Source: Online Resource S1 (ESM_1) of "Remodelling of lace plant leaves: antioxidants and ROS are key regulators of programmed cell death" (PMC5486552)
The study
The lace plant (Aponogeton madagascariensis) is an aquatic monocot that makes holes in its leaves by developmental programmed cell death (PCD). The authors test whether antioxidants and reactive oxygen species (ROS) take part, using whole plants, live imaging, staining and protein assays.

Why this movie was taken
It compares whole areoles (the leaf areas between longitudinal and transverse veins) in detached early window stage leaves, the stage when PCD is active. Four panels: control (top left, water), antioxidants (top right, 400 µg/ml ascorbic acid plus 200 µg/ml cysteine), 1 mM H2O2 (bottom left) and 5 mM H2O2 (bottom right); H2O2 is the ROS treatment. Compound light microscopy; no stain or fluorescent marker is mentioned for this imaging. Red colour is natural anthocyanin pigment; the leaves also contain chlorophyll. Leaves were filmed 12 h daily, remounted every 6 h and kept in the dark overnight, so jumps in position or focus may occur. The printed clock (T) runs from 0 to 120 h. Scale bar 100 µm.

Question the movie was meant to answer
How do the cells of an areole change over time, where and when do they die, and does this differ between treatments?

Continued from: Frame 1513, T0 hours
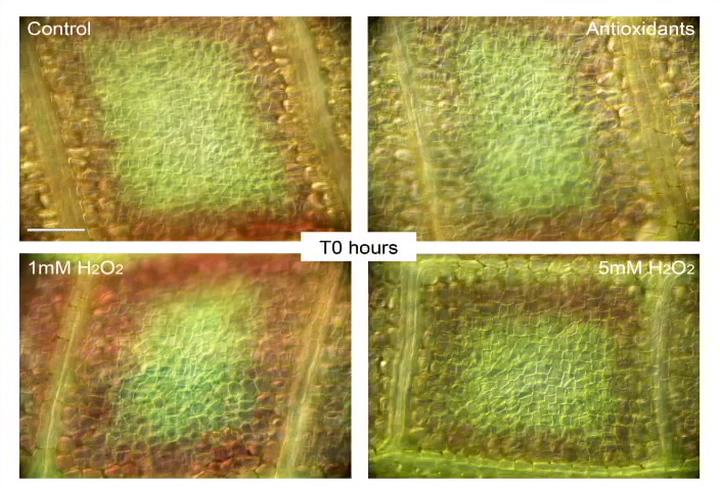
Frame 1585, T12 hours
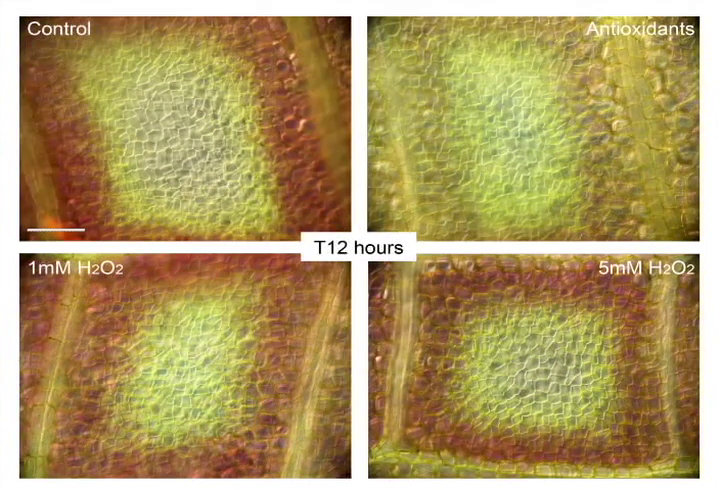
The areoles are back in the first 12 h, when PCD strips chlorophyll from the innermost cells while their walls stay connected. Control and 5 mM H2O2 cores turn grey while neighbouring cells in the same view stay green, so focus or lighting alone cannot explain the loss. The control's clearing is lopsided: its remaining green rim is thin beside one longitudinal vein and broad at the opposite upper corner, so cells do not advance at a rate set only by distance from the centre. The antioxidant core shows just a faint greyish patch, suggesting its programme has started but lags.

The border reddening needs care. In the control, rounded, glossy cells have given way to flat polygons, so a different cell layer is probably in focus. The two H2O2 areoles show the same cell pattern at T0 and T12, so a change of layer does not explain their reddening, but their veins shift in tint too. Suppression of anthocyanin by antioxidants fits other lace plant work (PMC9934333) but is only a possibility here.

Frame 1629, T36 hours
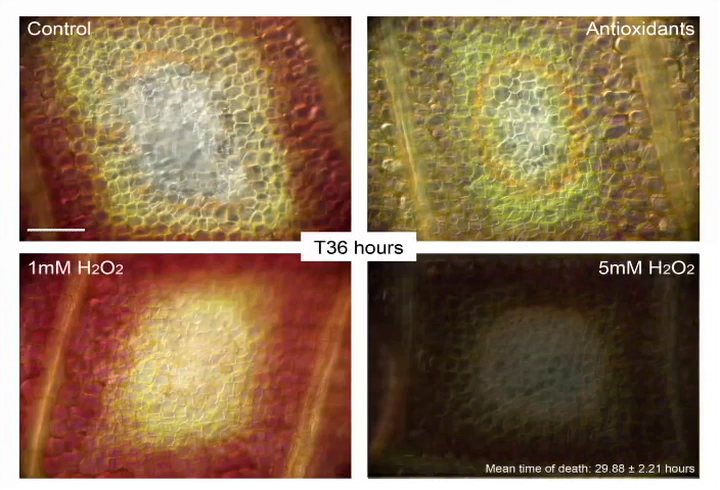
Cells that lose chlorophyll early are proving the likeliest to collapse, so the pattern of PCD is partly readable a day ahead. In the control, the structureless patch at T36 lies largely within the area already grey at T12 and runs toward the corner where the green rim was thin. The upper corner, where green was broadest, remains walled. The antioxidant areole's faint grey patch at T12 likewise falls within the core that its rim encloses by T36. The match is incomplete, because some early-grey control cells still have walls, so another step, perhaps tonoplast rupture, must follow pigment loss.

The 5 mM H2O2 core goes from green-grey to yellowish-white at T24, then looks less yellow at T36 even allowing for the dimming, while its margin turns more orange. Its central yellowing was therefore probably transient, perhaps carotenoids unmasked and then degraded, with pigment lingering at the edge. The 1 mM areole yellows but stays palest in the middle and greener-yellow toward its edge, so it keeps the centre-outward gradient; its veins and border shift in tint too, so lighting and defocus exaggerate the change.

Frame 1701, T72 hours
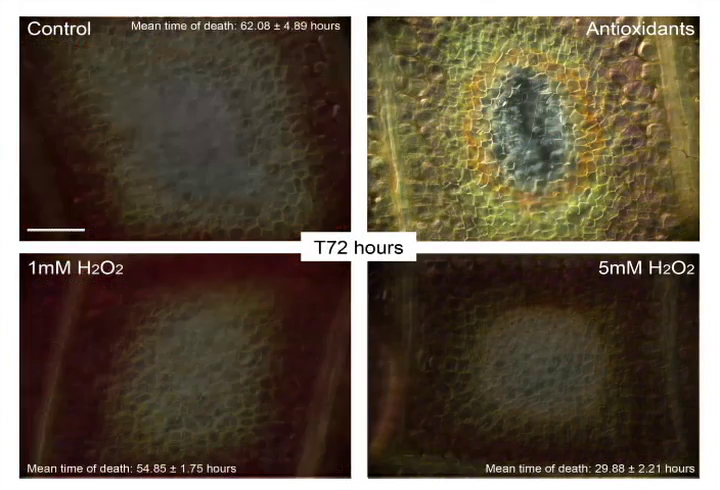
Antioxidants seem to delay mainly the entry into late PCD, not the last steps. The antioxidant-treated core keeps a green tint at T36, when its first central cells are only starting to wrinkle in the close-up, is pale with collapsed contents inside standing walls at T48, and is dark and wrinkled by T72. Collapse thus follows paling within about a day. The control's centre was mostly pale by T12 and had collapsed by T36, a similar lag. ROS may therefore act upstream of chloroplast breakdown, with tonoplast rupture following on its own schedule, though one areole per treatment and 12 to 24 h gaps leave this tentative. In other lace plant work a typical cell takes about 48 h from first chlorophyll loss to membrane collapse (PMC3466136).

The control's structureless patch loses its wrinkles by T48 but hardly spreads. Its neighbours keep their walls while they pale, though in the close-up those nearest the patch look greyer and wrinkled, so their contents may be collapsing.

The 1 mM H2O2 areole at T48 is palest centrally, with yellow-green cells toward its edge, so its PCD seems to retain the normal centre-outward gradient.

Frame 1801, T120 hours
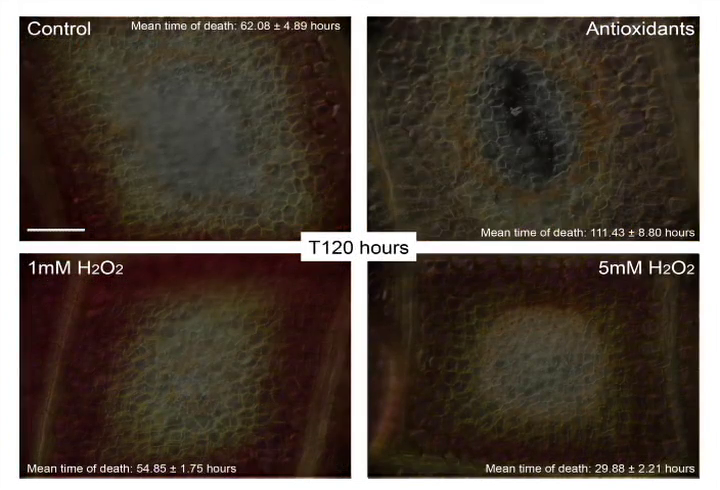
The antioxidant-treated areole spends these two days degrading tissue it has already killed, and contents appear to go before walls. At T72 its core is a wrinkled mass with few readable outlines. By T96 the core is wider and greyer, and by T120 flat polygonal outlines line both sides of the cleft, some of them where the tissue had looked wrinkled. These walls were probably folded rather than gone, although a different cell layer could be in focus.

Wall loss instead seems concentrated along the cleft. In the close-up of the same areole it is a smooth band without cell outlines at T72 and a near-black gap holding bright debris by T96. A bright fleck persists inside it from T96 to T120, perhaps a wall shred or light through a small tear, so rupture is likely but unproven.

The orange-brown rim loses contrast between T72 and T96, more on one flank than the other and partly because the cells beyond it lose their green, but it can still be traced at T120 and lies in nearly the same cells throughout. It therefore behaves as a lasting mark of the death margin; whether it acts as a barrier is not shown.

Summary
The lace plant leaf removes the middle of each areole by PCD and spares cells near the veins. At T0 all four areoles already had a green centre lacking visible anthocyanin inside a pigmented border. Dying cells then lost chlorophyll, mostly from the centre outward, while their walls stayed connected. Control and 5 mM H2O2 cores had paled by T12. Control cells collapsed into a whitish patch between T24 and T36. The 5 mM core turned yellowish-white with orange-brown specks by T24 and was marked dead by T36, still walled. The 1 mM core paled slowest and kept walled cells at T48. The antioxidant core gained an orange-brown rim between T24 and T36. Its protoplasts wrinkled inside standing walls by T48, its wall outlines were mostly lost by T72, it widened by T96, and it kept a dark cleft to T120, perhaps a tear. The leaf went on expanding: antioxidant-treated cells lay about 25% farther apart across the areole by T72. Printed mean death times were 29.88 h (5 mM), 54.85 h (1 mM), 62.08 h (control) and 111.43 h (antioxidants). ROS probably promote this death; no open perforation was confirmed.

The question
The movie answers this partly. Where cells die is fairly clear: paling starts centrally (T12, T24), and visible collapse stays within the anthocyanin-poor patch (control T36–T48, antioxidants T72–T120), of which the antioxidant core ends as roughly the central 30%. The order, chlorophyll loss before collapse before wall loss, is also clear. Treatment differences are clear at the extremes: antioxidants delayed protoplast collapse by about 12 h and loss of wall outlines by 12 to 48 h relative to the control, and 5 mM H2O2 was marked dead first (T36). The 1 mM effect rests on its printed mean, which is close to the control's; its own areole was less advanced than the control at T24 and T48, and no paler than the antioxidant one. The death endpoint is probably the loss of all PCD cells, as the companion legend implies. One areole per treatment, 12–24 h gaps, unequal starting states and changing focus prevent exact timing for individual cells, and panels marked dead are held images (the control and 1 mM ones repeat T48).

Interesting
1. An orange-brown rim edges the dying core, strongest with antioxidants (T36–T72), and stays in nearly the same cells to T120 while the tissue expands around it. Whole cells fill with the pigment, which favours oxidised phenolics over plastid carotenoids; at 5 mM the pigment is punctate instead. Its presence is certain; its role is not. Pigment microspectroscopy, phenolic stains and viability dyes could test whether it predicts or limits collapse.

2. Border cells redden by T24 in the control and both H2O2 areoles, but little with antioxidants. Other lace plant work reports that antioxidants lower anthocyanin (PMC9934333), so endogenous ROS may promote its accumulation in surviving cells. Confidence is low to moderate here, since the veins shift in tint too and focus and starting pigment differ. Anthocyanin extraction and ROS probes on matched areoles would test it.

3. Chlorophyll loss, protoplast collapse and wall loss can separate: many control cells paled by T24 remained walled at T48, and antioxidant cells collapsed inside walls that disappeared later. A second step, perhaps tonoplast rupture, may commit cells to collapse. I am fairly sure of the separation, not the mechanism. Tracking single cells at one focal depth with vacuole and viability markers, at hourly intervals, would test it.

